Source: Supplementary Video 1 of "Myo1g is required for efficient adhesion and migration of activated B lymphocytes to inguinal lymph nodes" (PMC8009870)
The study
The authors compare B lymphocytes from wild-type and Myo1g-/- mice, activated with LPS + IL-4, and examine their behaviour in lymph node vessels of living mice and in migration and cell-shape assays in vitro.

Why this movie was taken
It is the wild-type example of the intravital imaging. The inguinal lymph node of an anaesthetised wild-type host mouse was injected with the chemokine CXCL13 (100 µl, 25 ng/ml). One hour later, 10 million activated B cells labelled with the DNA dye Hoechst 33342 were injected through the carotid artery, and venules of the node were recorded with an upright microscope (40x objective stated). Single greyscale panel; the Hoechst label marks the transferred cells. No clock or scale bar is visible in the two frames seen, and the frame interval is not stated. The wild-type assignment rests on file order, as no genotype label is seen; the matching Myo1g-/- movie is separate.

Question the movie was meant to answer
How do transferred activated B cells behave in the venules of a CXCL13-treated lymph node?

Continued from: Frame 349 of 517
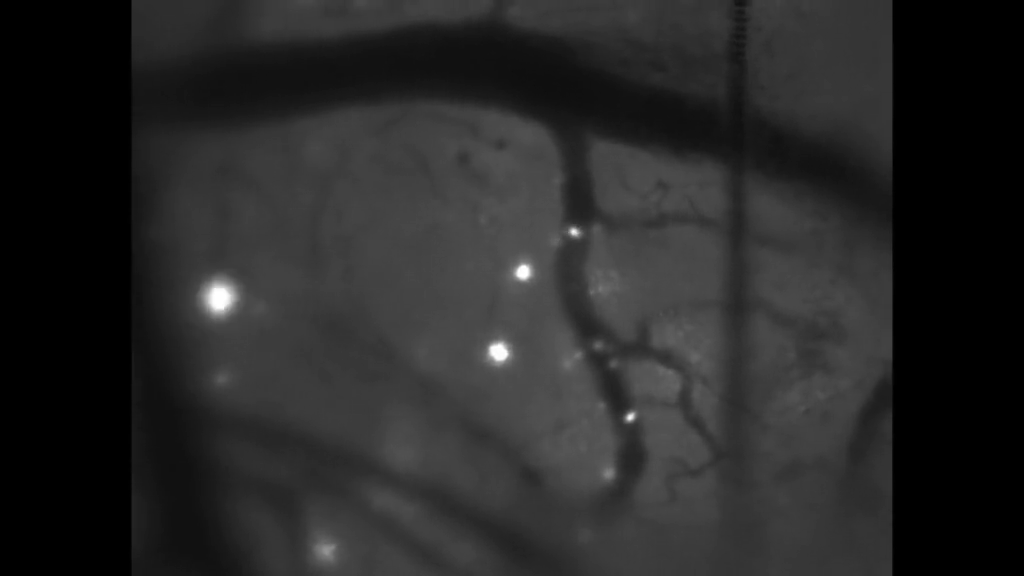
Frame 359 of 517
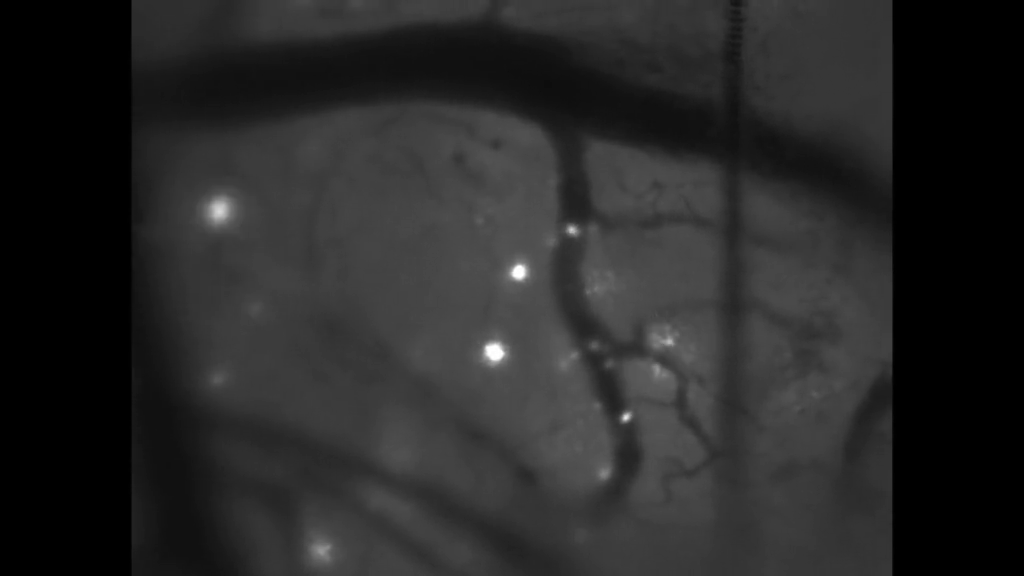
The deep B-cell clump keeps travelling toward the trunk, so its vessel bends that way; whether it drains there is not shown. It moves about one width by frame 354 and slightly farther by 359, following a faint dark line in the tissue. It stretches along its path, then becomes round and dimmer, consistent with deformation in a narrow vessel followed by sinking deeper, though loss of cells could also dim it.

The released venular B cell has almost stopped at the upper tributary's mouth, moving little beyond the tissue shift. New bonds may be holding it, but with only two new images, re-arrest is provisional. Its former neighbour stays arrested.

The mottled signal on both sides of the side branch, faint in the preceding images, brightens sharply at 359. A B cell or clump has probably come close beneath the branch's light-absorbing blood, in that branch or a companion vessel. The earlier faint glow suggests that it approached from deeper tissue instead of arriving in one jump. A long trunk streak at 354 shows another cell still in fast flow.

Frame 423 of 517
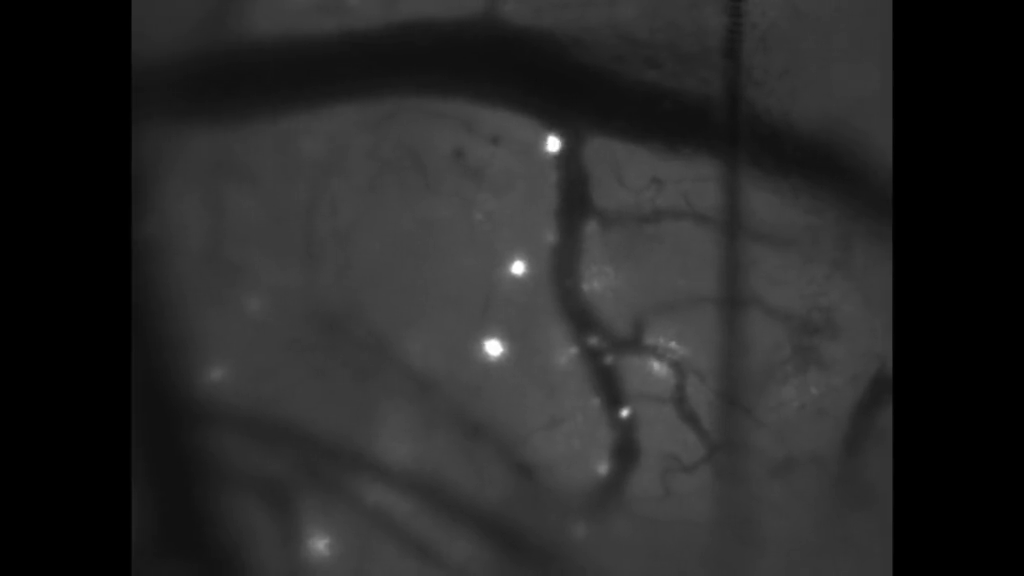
The released B cell resumes its journey, so the provisional re-arrest at the upper tributary's mouth was only a pause. It passes the tributary by frame 380, barely advances between 391 and 402, then covers two to three of its own widths between 412 and 423 to reach the corner where the venule meets the trunk. Adhesive bonds probably kept forming and failing under flow, with fewer holding near the outlet.

The cell dims over the lumen at 380, stretches across the wall's edge at 391, then becomes compact and bright there. It probably moved around the vessel's circumference, leaving less light-absorbing blood above it. It now lies at or just outside the visible blood column, but its rapid advance along the wall argues against completed exit into tissue.

In the trunk, a blurred streak on the tributaries' side at 378-382 is followed by a long one on the far side at 383-387. If this is one B cell, trunk blood flows away from the tributaries' side, and many times faster than the venular cell moves.

Its former neighbour stays arrested. The deep clump is gone by 370, carried away or out of focus. The side-branch signal condenses by 370 into two bands flanking the vessel and then stays, suggesting that some labelled cells remain held there.

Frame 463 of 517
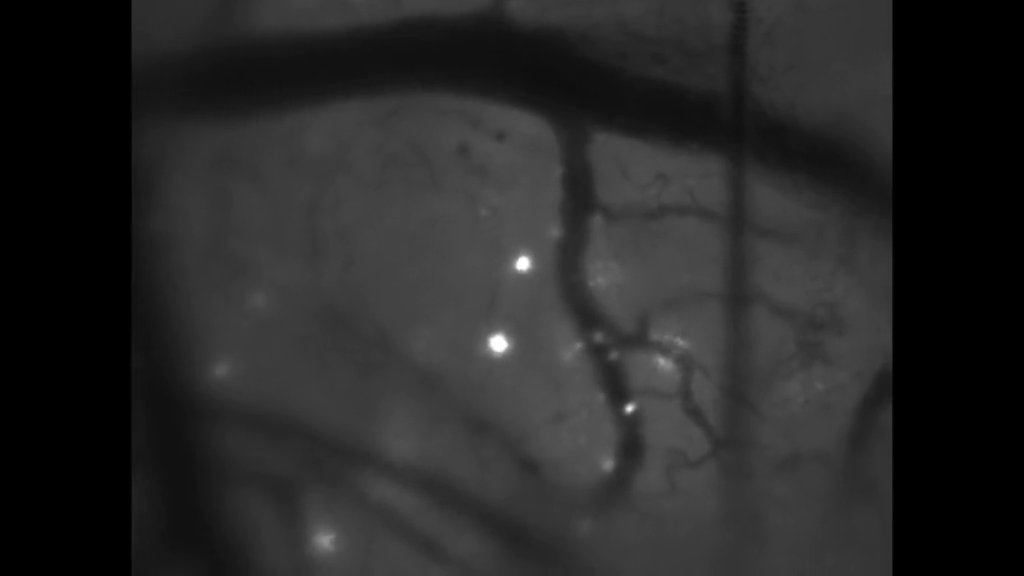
The released B cell finally leaves the venule for the trunk, so its long passage ended in return to the circulation, not exit into tissue. By frame 430 it has rounded the corner onto the trunk's edge, on the side away from the venule's tributaries. A compact signal there has a faint streak pointing onward, as if the cell lingered and was then swept away within one exposure. At 436 a longer, dimmer streak lies farther along the edge, and by 443 it is gone. Adhesive bonds probably failed faster than they re-formed where trunk flow reached the cell. This sequence gives direction to trunk flow and strongly supports venular drainage, although the 436 streak could be a second cell.

Its former neighbour, the wall-associated cells, the side-branch residue and the two bright extravenular signals all keep their places through 463. Adhesion therefore still varies widely among these cells, and none visibly crosses the wall.

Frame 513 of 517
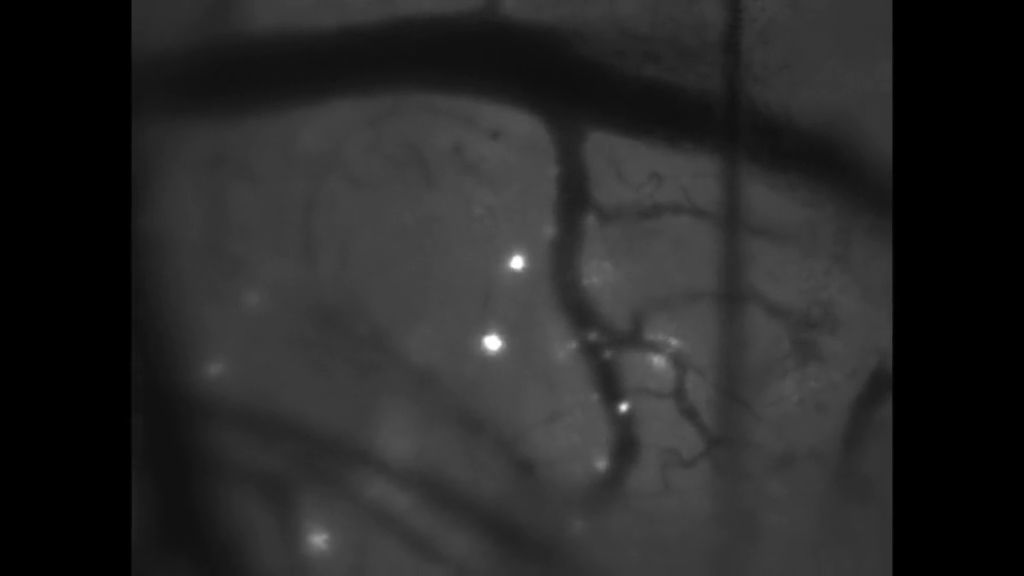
The node has settled into quiet retention: no B cell visibly lets go or crosses a vessel wall, and no streak appears in the trunk or venule. The arrested cell in the lower venule, the fainter wall-associated cells and the side-branch residue all shift together with the vessels. This is tissue movement, probably from breathing or drift, rather than crawling. The two bright extravenular signals also keep their spacing, so those cells or clumps remain lodged or adherent. One sign of traffic remains: a diffuse glow flares for a single image at 473-477 in the tissue beside the deeper vessel, probably a labelled cell passing below focus.

The absence of streaks may mean that fewer labelled B cells are still circulating, though fast cells could pass unsampled. The vessels stay dark with blood, but without a passing cell, venular flow is not directly shown here. The venular cell has nevertheless held on through the earlier periods of flow and outlasted its released neighbour, which fits stronger integrin adhesion or a more sheltered site. Adhesion can therefore persist without leading to exit during this recording; CXCL13's contribution remains untested without an untreated node.

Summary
B cells enter this lymph node in blood, and adhesion and vessel calibre probably set how long each stays. Long streaks in the trunk (frames 2-7, 83-87, 213-222, 283-287, 353-357, 383-387) are probably cells in fast flow. A cell or clump in the side branch moves slowly and disappears by frame 15. Another lodges beyond the fine tributaries by frame 18, squeezes into that branch around frames 170-193 and clears by 228-231; the branch holds blood on both sides of it throughout. Two more cells or clumps follow the trunk's edge toward the venule mouth (98-127 and 158-197), probably in a companion vessel.

Two strongly labelled cells are held in the lower venule. One shifts by about half its width around frames 100-155, creeps from about 285 and probably releases by 308. It travels in runs and pauses along the wall, reaches the trunk corner by 423, and is gone by 438. Its route, and streaks passing up the venule into the trunk at 253-262, strongly support venular drainage into the trunk. In the tissue, a deep clump moves at frames 333-359 and is gone by 370. The other venular cell, most wall signals and two bright extravenular signals persist through frame 513, with side-branch residue remaining from 359. No trunk or venular streak appears after 437.

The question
The movie answers partly. In this CXCL13-treated node, the transferred cells show rapid passage (trunk streaks), slow, interrupted movement along the wall (308-430), and long arrest (one venular cell, frames 1-513). Arrest can reverse: the released cell probably returns to the blood at 430-437. None visibly crosses the vessel wall.

The released cell probably rolls slowly. It moves about one width or less in most images, while flowing cells smear across nearly twenty in one exposure; crawling at the few µm/min reported for B cells around such venules (PMC9715433) would imply implausibly slow blood. This stays provisional, because the frame interval and scale are not given and depth is not resolved. The movie cannot show what CXCL13 or Myo1g contributes. That needs an untreated node and many recordings of each genotype: in the matching Myo1g-/- recording labelled cells also hold in a venule, so retention in one example does not separate them. The wild-type label rests on file order.

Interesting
1. Neighbouring cells in one venule differ: one shifts, creeps and releases by 308, the other holds to 513 with no movement of its own. Integrin activation, endothelial ligand or local shear may differ. The contrast is clear, the cause unknown. Test by imaging flow and active LFA-1 on tracked cells, then blocking LFA-1 or CXCR5.

2. Side-branch passage is slow, and the second object stretches to more than twice its width, then rounds and stalls (frames 170-227). The vessel's tight fit or adhesion could brake it. Blood stays on both sides, so obstruction is not shown. I am moderately confident that passage is mechanical in part. Test with a plasma tracer, red-cell velocity measurements, and beads or resting B cells of known size.

3. Faint signals along the venule wall barely move from frame 1 to 513. They could be firmly adherent B cells, cells already outside, or host perivascular cells that are autofluorescent or took up dye. Their persistence is clear, their identity uncertain. Test with genetically labelled B cells, an endothelial marker, three-dimensional imaging and a pre-transfer recording.

